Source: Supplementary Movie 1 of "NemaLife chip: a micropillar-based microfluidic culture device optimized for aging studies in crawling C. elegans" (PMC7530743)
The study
The authors build a transparent PDMS chip for keeping C. elegans through adult life. Each chamber holds a lattice of micropillars in fluid, with ports for loading, feeding and washing and with sieve channels at the sides. They test pillar geometry, washing and feeding, and measure lifespan and health.

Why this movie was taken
It belongs to the tests of culture maintenance and shows a chamber with adults and progeny; the frames are labelled "Before washing". It is a single transmitted-light view with no fluorescent marker. The first and last frames show opposite ends of a chamber, so the view changes during the movie. The related figure uses wild-type adults about 24 h after loading, about 40 per chamber instead of the usual 10–15; that this movie shows the same chamber is likely but not stated. Adults are roughly 0.9–1.5 mm long. Frame interval, playback speed and scale bar are not given.

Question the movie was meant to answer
What does the chamber contain before a wash, where are animals of different sizes, and how do they move among the pillars?

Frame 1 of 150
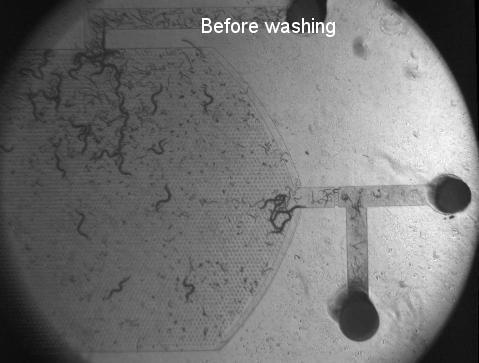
This chamber holds a self-reproducing *C. elegans* population: egg-laying adults and their offspring share one fluid-filled micropillar lattice. Adults are normally self-fertile hermaphrodites that eat bacteria and lay a few hundred eggs over several days, and larvae hatch within about half a day of laying. A worm moves by contracting dorsal and ventral body-wall muscles alternately, sending bends along its body; pillars give those bends something to push against, as posts do in other devices [PMC2430527], so it can crawl rather than thrash as it would in open liquid. An ageing study must follow only the founding adults, so washing has to remove progeny, which would otherwise eat the food and mature into look-alikes. The movie asks what has built up beforehand, and where.

Reproduction is already well under way. Thick, dark adults lie among far more numerous thin larvae, while the smallest specks could be eggs, young larvae or food debris. Isolated adults hold the S-shaped posture of crawling, but a still cannot show movement. Other adults overlap in tangles near the side-channel opening and at the port entrance, perhaps drawn by leftover food or held up at the boundary. Larva-sized worms crowd the side channel and occupy the port channels. A body as thick as an adult also stands in the short neck joining the lattice to the side channel, so passages beyond the lattice are probably open to adults as well as to larvae.

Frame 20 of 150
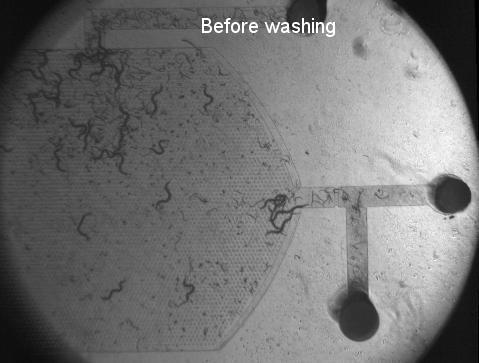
The worms are alive and moving, but the adults mostly bend in place rather than travel. Isolated adults shift by less than a body length: the one at the centre of the lattice first slides about a sixth of its length away from the side channel, then draws its other end over and changes from an S into a shallow C, so it moves one way and then back. Others keep nearly the same wave. In the tangle near the side channel, a chain of overlapping adults parts at mid-length by about frame 11 and stays mostly parted. At the port entrance, an adult loop opens as one body straightens into the channel mouth, and the adult-thick body in the side-channel neck bends and partly withdraws. These groups are therefore loose contacts between animals that can slide apart, not fixed clumps.

Larvae rearrange more: the thin bodies in the side channel, around the tangles and in the port channel form a different pattern in almost every view, though individuals in the crowd cannot be followed.

Little adult travel could mean dwelling, since well-fed *C. elegans* slows on bacteria through dopamine neurons that sense them mechanically [PMC2836364], or crowding, or simply a short interval. Nothing here separates these.

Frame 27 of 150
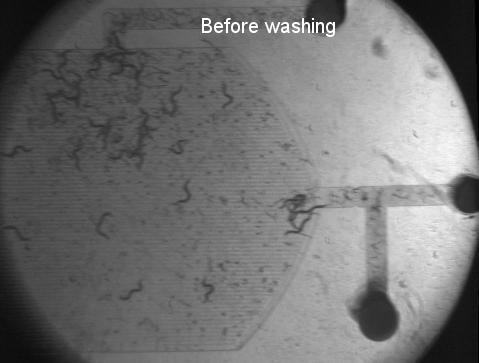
The adults hold their places and do very little crawling over this interval. The whole chamber slides across the view because the stage has begun to move, so the shared drift is not locomotion. Measured against the chamber walls, most isolated adults keep nearly the same bends and the knot at the port entrance keeps its arrangement. The exception is the central adult, which goes on drawing its trailing end up toward the side channel and shifts by about a tenth of its length, as a slow crawler would. Seven frames at an unknown rate cannot tell dwelling on food from a short sample.

Before the view moves, thin larvae in the port channel change their bends slightly while staying in the same stretch, so they are active there rather than visibly passing through. Motion blur then hides their movements and stretches small bodies and specks. The shift brings one more isolated adult into view and shows more of another previously at the edge, so adults also occupy the lattice farther from this port.

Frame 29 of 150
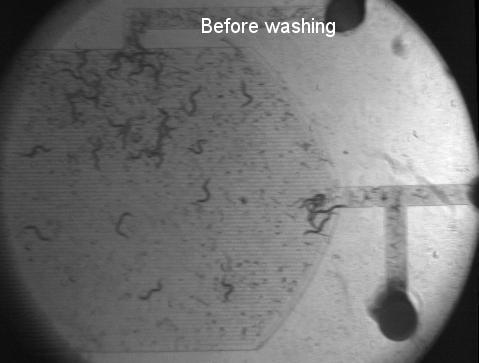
The adults show no clear crawling over these two frames. Measured against the chamber walls, isolated worms keep their S or C bends, and the knot at the port entrance and the tangles near the side channel keep their arrangement while the stage carries the chamber along. A crawling worm must pass bends along its body, so held bends mean no wave advanced detectably. That may be a pause, but two frames are probably too brief to tell. Larvae in the port channel and its side arm also stay in nearly the same places, with no visible flow carrying them out.

The stage movement helps identify the smallest objects. Several specks outside the chamber stay fixed in the view while the worms and walls shift, so they belong to the optics. Some specks inside may be the same, adding a non-biological possibility to the first note's list. The two adults at the far edge are now seen whole, both with crawling-type bends and apart from the crowd.

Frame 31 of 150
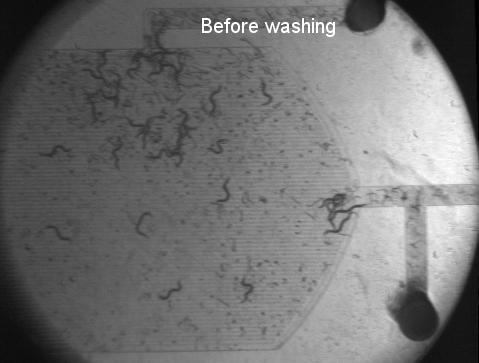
The adults keep still while the stage carries the chamber along: each isolated worm holds its S or C and shifts by the same amount as the walls, and the knot at the port entrance keeps its shape. No body wave advanced detectably, which over two frames still cannot tell a pause from too short a sample.

The progeny are easier to read as the blur eases. Thin, larva-like bodies crowd the lattice around the side-channel opening, near many of the adults, while short dark specks are more conspicuous toward the tapered end. The clearest of these specks travel with the walls, so they belong to the chip, not the optics as the last note allowed; eggs, small larvae and food clumps all remain possible. Larvae may gather near the side channel because of food or because adults laid eggs there, but the movie does not show which. Those in the port channel stay in place, with no sign of flow.

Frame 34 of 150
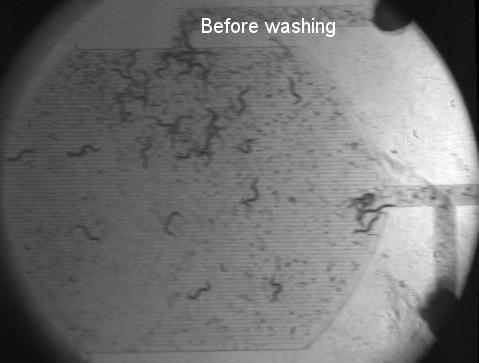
The adults still show no detectable crawling, and the continuing stage movement does not visibly disturb them. Isolated worms keep their S or C bends and move with the walls, and the knot at the port entrance keeps its arrangement. In other work, *C. elegans* often backs up when its dish is tapped, through touch-receptor neurons. No reversal is visible here, but the stage motion may be too gentle, or three frames too few, to show one. Larvae in the port channel and its side arm also stay in place, so there is still no sign of flow sweeping them along.

Another adult comes into view far from the port, extended in a shallow wave and apart from the crowd. More small, larva-like bodies appear along the side wall beyond the adult tangles, so the progeny-rich zone probably extends along this wall rather than ending at the side-channel opening. Renewed blur prevents separating larvae from debris there.

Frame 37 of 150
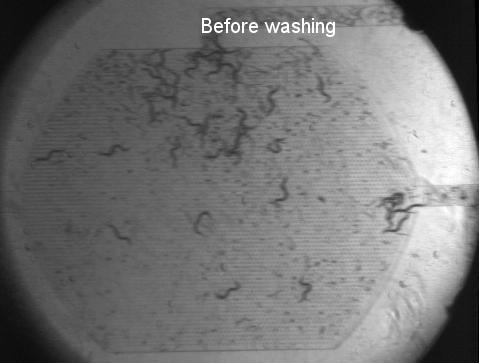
The adults remain spread unevenly through the chamber, and almost none crawls detectably: isolated worms and the knot at the port entrance shift together with the walls and hold their bends. One isolated adult in the half away from this port may be an exception, creeping slightly along its own axis away from the side channel, though only by a few hundredths of its length. The opposite tapered end is now coming into view, so most of the lattice can be surveyed at once. Most adults occupy the half nearest the side channel; only a few isolated worms lie in the other half. That bias could reflect food left near the side channel or contact between worms, but neither is shown.

A briefly sharper view partway through supports the idea that progeny extend along the side wall. Thin, curved, larva-like bodies lie among and beyond the adult tangles toward the far shoulder, while many objects nearer the port are compact specks. Blur had drawn these specks into short rods, so rod shape alone does not mark a larva. Their compactness fits eggs, very young larvae or food clumps equally well.

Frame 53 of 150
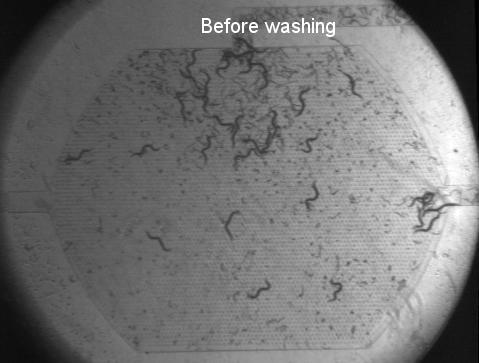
Some isolated adults are plainly moving. In the sparsely occupied half, one adult creeps about a third of a body length along its own axis, away from the side channel, and it does so steadily while the stage carries the chamber along, so its progress is its own. The central adult first lengthens the bent end of its C, then from about frame 47 pushes its opposite end outward and the C becomes an angular hook. The adult nearest the far port begins to curl its leading end as it lies beside the chamber wall. Another, below the tangles, loosens a tight curl into an open S. Most other adults and the knot at the port entrance keep their arrangement.

The steadier view resolves fine, curved, larva-like bodies packed into the patch enclosed by the adult tangles. Adults and progeny thus share this area, which would fit a remaining food patch, or larvae staying near where they hatched; bacteria themselves are not visible. The opposite port channel, now in view, looks nearly free of worms, unlike the crowded side channel, so small animals have not spread evenly through the chamber's exits.

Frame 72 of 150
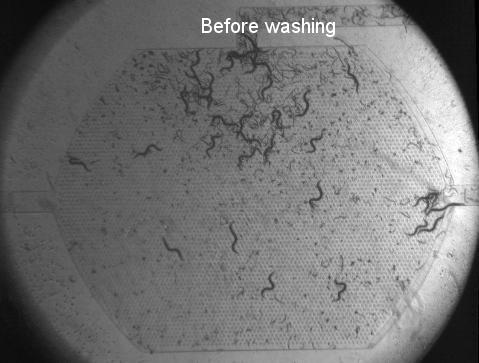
At least two adults are crawling slowly, and another is turning. The central adult threads its body through its hook and moves nearly half a body length away from the side channel, one end leading and the rest following the same bends. The isolated adult beyond it keeps going in its own direction and gains a little over a third of a body length. Both fit muscle bends passing along the body and pushing on the pillars.

Beside the chamber wall near the opposite tapered end, an adult folds its leading end back under its body into a tight hairpin. The fold then stays in place while the body is drawn round it: the old limb shortens as the new one lengthens away from the wall. That resembles the deep "omega" turn *C. elegans* uses to reorient; its leading end is probably the head, but its ventral side cannot be identified.

The crowded adults also rearrange. Bodies in the tangle separate and form new loops, and at the port one adult stretches farther into the chamber while the rest of the knot largely holds. Thin larvae keep shifting around the tangles and in the side channel. In contrast, many compact specks nearer the port keep their places among the pillars, favouring eggs or debris over active larvae.

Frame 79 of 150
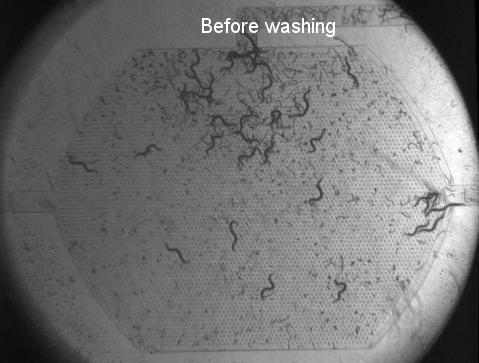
The turning adult near the opposite tapered end completes its reorientation. The last of its trailing limb is pulled round the fold, which stays put by the wall, while the leading part extends into the chamber as a shallow crawling wave. The body therefore follows its leading end through the bend, rather than the hairpin springing open, which strengthens the omega-like reading: the deep bend passes back toward the tail as the worm sets off on its new heading.

With the chamber walls now steady, small displacements belong to the worms themselves. In the sparsely occupied half, one isolated adult slides roughly a fifth of its length along its own axis, away from the side channel. The central adult does the opposite: having moved away from the side channel, it now edges back toward it with its other end leading, so it has reversed. Nearby adults thus move independently, which argues against bulk flow carrying them.

The adult tangles and the port knot largely hold their arrangement. Thin larvae among the tangles and in the side channel keep changing their curves, so the crowded zone holds active progeny even where adults barely travel.

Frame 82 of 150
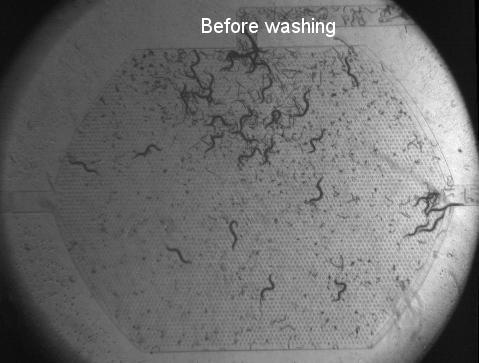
The isolated adults continue their slow, independent crawling, with no new turns. In the sparsely occupied half, the adult that was sliding away from the side channel advances slightly farther along its own axis, while the central adult keeps edging toward the channel after its reversal. Keeping opposite directions across successive intervals fits muscle-driven movement better than drift. The lowest adult at the port extends one end a little without moving the whole body.

A fine process now lies against one adult far from the side channel. It changes from a curve tucked under the adult to a straight line beside it within these few frames, while the adult itself holds its bend, so it is probably a larva touching the adult rather than the adult's tapered tail.

Larvae change shape faster than adults travel. Thin bodies in the side channel regroup into new loops, and one beside the wall just above the port bends from an open form into a small loop. The adult tangles largely hold, and most specks stay put.

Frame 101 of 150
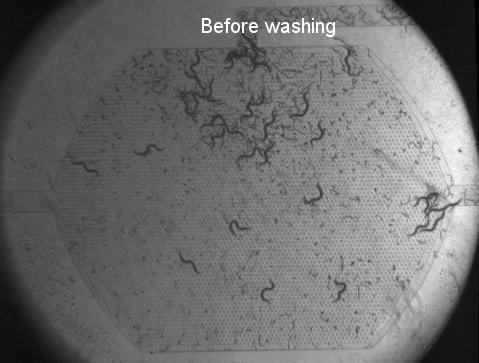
The crowded adults now do more than trade bends: some unwind and travel through the tangles. An adult wound into a tight ring opens by about frame 91 and stretches alongside its neighbours. Another, hanging from the group at the side-channel opening, slides away and joins the bodies beyond, though overlap makes its identity less certain. So the clusters exchange members, as temporary gathering on food would produce, but so would chance encounters in a dense chamber.

In the sparser half, the adult crawling away from the side channel gains about another two-fifths of a body length in the same direction. The central adult keeps crawling with its new leading end: that end bends round and extends while the opposite end is drawn up behind it, so its deep hook is a path the body is following. Such slow, back-and-forth movement resembles dwelling, in which worms on food alternate forward and backward runs [PMC2762077], although food cannot be seen here. One adult among the specks near the port-side taper shows no change of posture at all and may be quiescent or dead.

The fine body beside the adult near the opposite wall separates and moves away by frame 86, so it was a larva. Larvae keep reshaping in the side channel and among the tangles, while nearly all compact specks stay put, again with no sign of bulk flow.

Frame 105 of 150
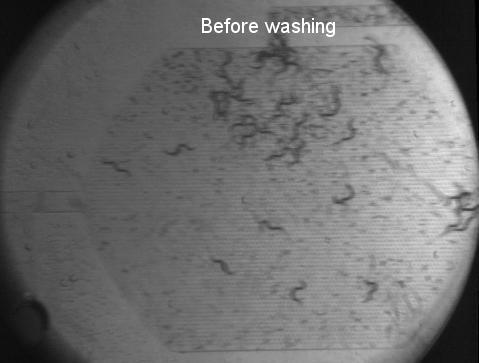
Two isolated adults probably keep crawling slowly as the stage moves again and carries the chamber along. The central adult draws the trailing limb of its hook up toward the bend while its leading end lies slightly farther ahead, as expected if the body is still following its head round the curve. The adult travelling away from the side channel also has its trailing end drawn closer. Blur along the stage motion thins upright parts of both bodies, so the size of these steps is uncertain over only four frames. The C-shaped worm beyond them, most other isolated worms, the tangles and the port knot move with the walls and hold their arrangement, and no adult shows a visible startle response.

More of the far port channel is now in view and still shows no clear worms, supporting the uneven spread of animals among the exits. Blur again prevents larvae from being told apart from specks.

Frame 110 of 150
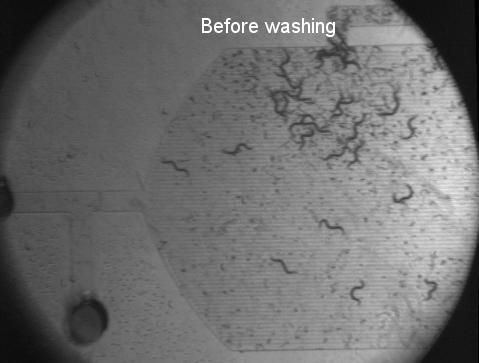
The adults change little while the stage carries the chamber along, but the crawlers have not stopped. As blur clears, the central adult's trailing limb is only a short hook and its leading end has begun to curve away from the side channel, so the body has slid on through its bend into a shallow wave. The travelling adult's leading end also lies slightly farther ahead, while its C-shaped neighbour holds its bend. One adult just outside the tangles seems to draw its outstretched end into a C, but clearing blur could account for that.

Progeny remain uneven: thin, curved, larva-like bodies fill the patch among the tangles and the side channel, while compact specks dominate elsewhere. Similar, fainter specks lie outside the chamber, where worms should not live, so specks alone cannot be counted as progeny. At this sharpness the far port channel and its side arm show no clear worms, unlike those at the opposite port. Larvae perhaps stay near food or where they hatched.

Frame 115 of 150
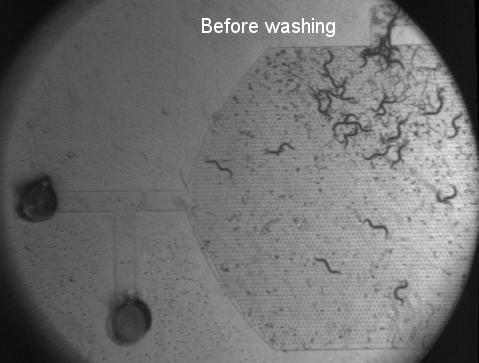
The central adult goes on crawling: its leading end curves farther away from the side channel and its trailing hook shortens as the body follows, a shift of roughly a tenth of its length. The other isolated adults hold their bends and move only with the chamber walls over these five frames, and the tangles largely keep their arrangement. At the side-channel opening, a dark body as thick as an adult now reaches farther along the neck, toward the bend of the channel. It may be one adult pushing its front or tail through, or overlapping bodies with the same outline. Adult-thick bodies have stood in this neck since the start, so adults as well as larvae probably enter it.

The pillars and small bodies are now resolved together. Slender, curved, larva-like animals form a mesh among the tangles and along the wall beside the opening, whereas compact specks dominate near the tapered shoulder. At the far port, one slender, larva-like body lies curled in the lattice just inside the channel mouth, and a fainter curved outline lies beside the crossbar in the channel. A few progeny may therefore live at this end, without the crowding seen in the side channel.

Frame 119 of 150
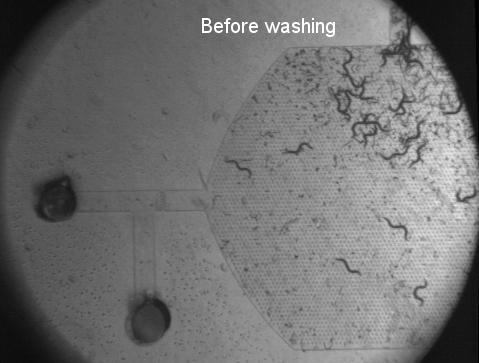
Larvae are active at the far port while the adults change little. The slender larva just inside the channel mouth bends differently in almost every frame and crawls most of its own length along the end of the lattice. Beside the crossbar in the channel, the faint curved outline shifts from a V to an upright L in the sharper frames, so it too is probably a living larva. Progeny have thus reached this exit, though only a few are visible.

Among the adults, the central one straightens its trailing end slightly as its body settles into a shallow wave, and the travelling adult moves by only a few hundredths of its length. Over four frames this cannot separate a pause from slow crawling. The adult-thick body in the side-channel neck stays there without advancing. Its persistence makes a momentary blur less likely, though overlapping worms could still produce the outline. As blur eases, thin larva-like bodies appear as loops and arcs through the tangles, supporting a shared adult-progeny zone.

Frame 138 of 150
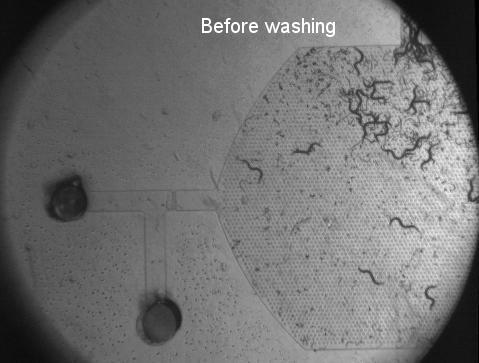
The adults are crawling and rearranging again once the stage settles. In the sparser half, the adult heading away from the side channel gains nearly another half body length along its own axis, beyond the drift of the walls. The central adult reverses once more: after about frame 124 it draws its advanced end back and extends the other, sliding about a fifth of a body length. One adult thus covers ground while its neighbour shuttles. The adult nearest the far port slides a little farther from the wall as its leading end curls into a hook.

In the tangles, a looped adult opens and lies alongside its neighbours, and the chain reaching the side wall parts late in the interval, again fitting loose contacts that slide apart. In the side-channel neck, the dark mass now resolves into several strands side by side, so it is probably a bundle of bodies rather than one adult.

At the far port, the larva inside the mouth keeps bending and crawls a little over its own length through the lattice toward that adult. The outline beside the crossbar flexes repeatedly between upright, diagonal and hooked forms while the crossbar and a round speck next to it stay fixed, so a larva is alive in this channel.

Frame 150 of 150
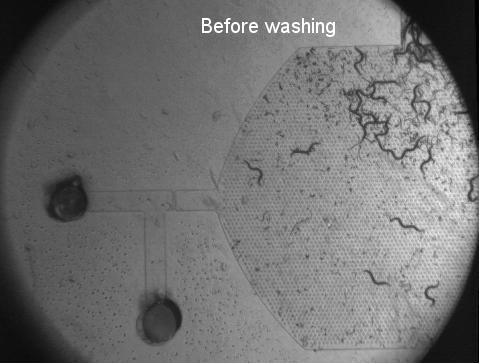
The adults keep crawling and regrouping with the stage at rest, so these changes are their own movement. In the sparser half, the travelling adult advances nearly another fifth of a body length and shifts its bends, as expected if a muscle wave is passing along it. The central adult pauses and then edges back by about a tenth of its length, still shuttling over the same ground. The adult nearest the far port draws in its outstretched end and slides slightly, and the larva that has been crawling through that end of the lattice reaches it.

Within the crowd, two crossed adults progressively rearrange into facing arcs, and a nearby S-shaped adult straightens toward the chain beside it. Contacts thus form as well as break. Fine bodies around the tangles and the strands in the side-channel neck keep changing curve, whereas most compact specks hold still.

In the far port channel, the larva beside the fixed crossbar goes on flexing between an upright line and a small curve without leaving. Progeny therefore occupy both ends of the chamber, though very unevenly.

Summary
The chamber holds a self-reproducing *C. elegans* population, with adults and thin, larva-like progeny sharing one pillar lattice. Body-wall muscles bend the adults into S and C shapes, and the pillars probably give these bends purchase for crawling. The frame interval is unknown, so times are frame numbers.

Larvae reshape faster than adults throughout. Stage motion carried the whole chamber across the view at about frames 25–55 and 103–123, but measured against the walls some adults kept moving. One isolated adult crawled away from the side channel almost steadily from frame 31 to 150, covering about 2.3 body lengths in total. The central adult instead shuttled: it moved nearly half a body length one way by frame 72, reversed, and reversed again after about frame 124. Near the far port, an adult folded its leading end under at frames 52–60 and drew its body round the fold by frame 79, an omega-like turn beside the wall. One adult near the port-side taper showed no change of posture from frame 1 to at least 101. Crowded adults parted, uncurled and regrouped. Neighbours moving in different directions, among specks that stayed put, argue for muscle-driven movement rather than flow.

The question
Largely answered. Before washing, the chamber contains adults, many larva-like progeny and some 250 compact specks outside the crowd. Almost all these specks stay fixed, which favours eggs or debris over active larvae. Adults and larvae crowd near the side channel, with isolated adults in the other half. Between frames 57 and 101 over half of the visible side channel's area changed, about a quarter of the crowded zone's and about 2% of the sparse lattice's, so active larvae are concentrated at that side. Adult-thick bodies also occupy the neck of the side channel. Larvae occupy the near port channel, where adults knot at the entrance; at the far port one larva flexes inside the channel and another crawls from its mouth into the lattice (frames 115–150). Adults crawl slowly, reverse, turn and slide past one another. Absolute speeds and reliable counts of worms cannot be obtained, only isolated larvae can be followed, and washing itself is not shown.

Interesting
1. Adults and progeny persistently share the zone near the side channel. Leftover food, hatching there or social attraction could each explain it. The clustering is clear; its cause is not. Fluorescent bacteria would map food, and *npr-1* mutants, which aggregate strongly on food, would provide a comparison for social behaviour.

2. The two port channels differ: one holds many larvae and an adult knot at its entrance, while the other has one clear living larva inside. Loading or feeding through one end could bias where worms settle. I am confident of the difference, not the reason. Swapping the loading and feeding ports and imaging both ends would test this.

3. Isolated adults differ: one travels persistently, one shuttles back and forth, and one is motionless. On food, other work describes dwelling (slow, with many reversals) and roaming (sustained forward runs) [PMC2762077]; the shuttling looks like dwelling, but slow travel could also reflect pillar spacing, and the motionless adult could be resting or dead. I am confident of the movements and unsure of their causes. Timed, higher-magnification tracking with and without food and across pillar spacings, plus a gentle touch to the still adult, could separate these.

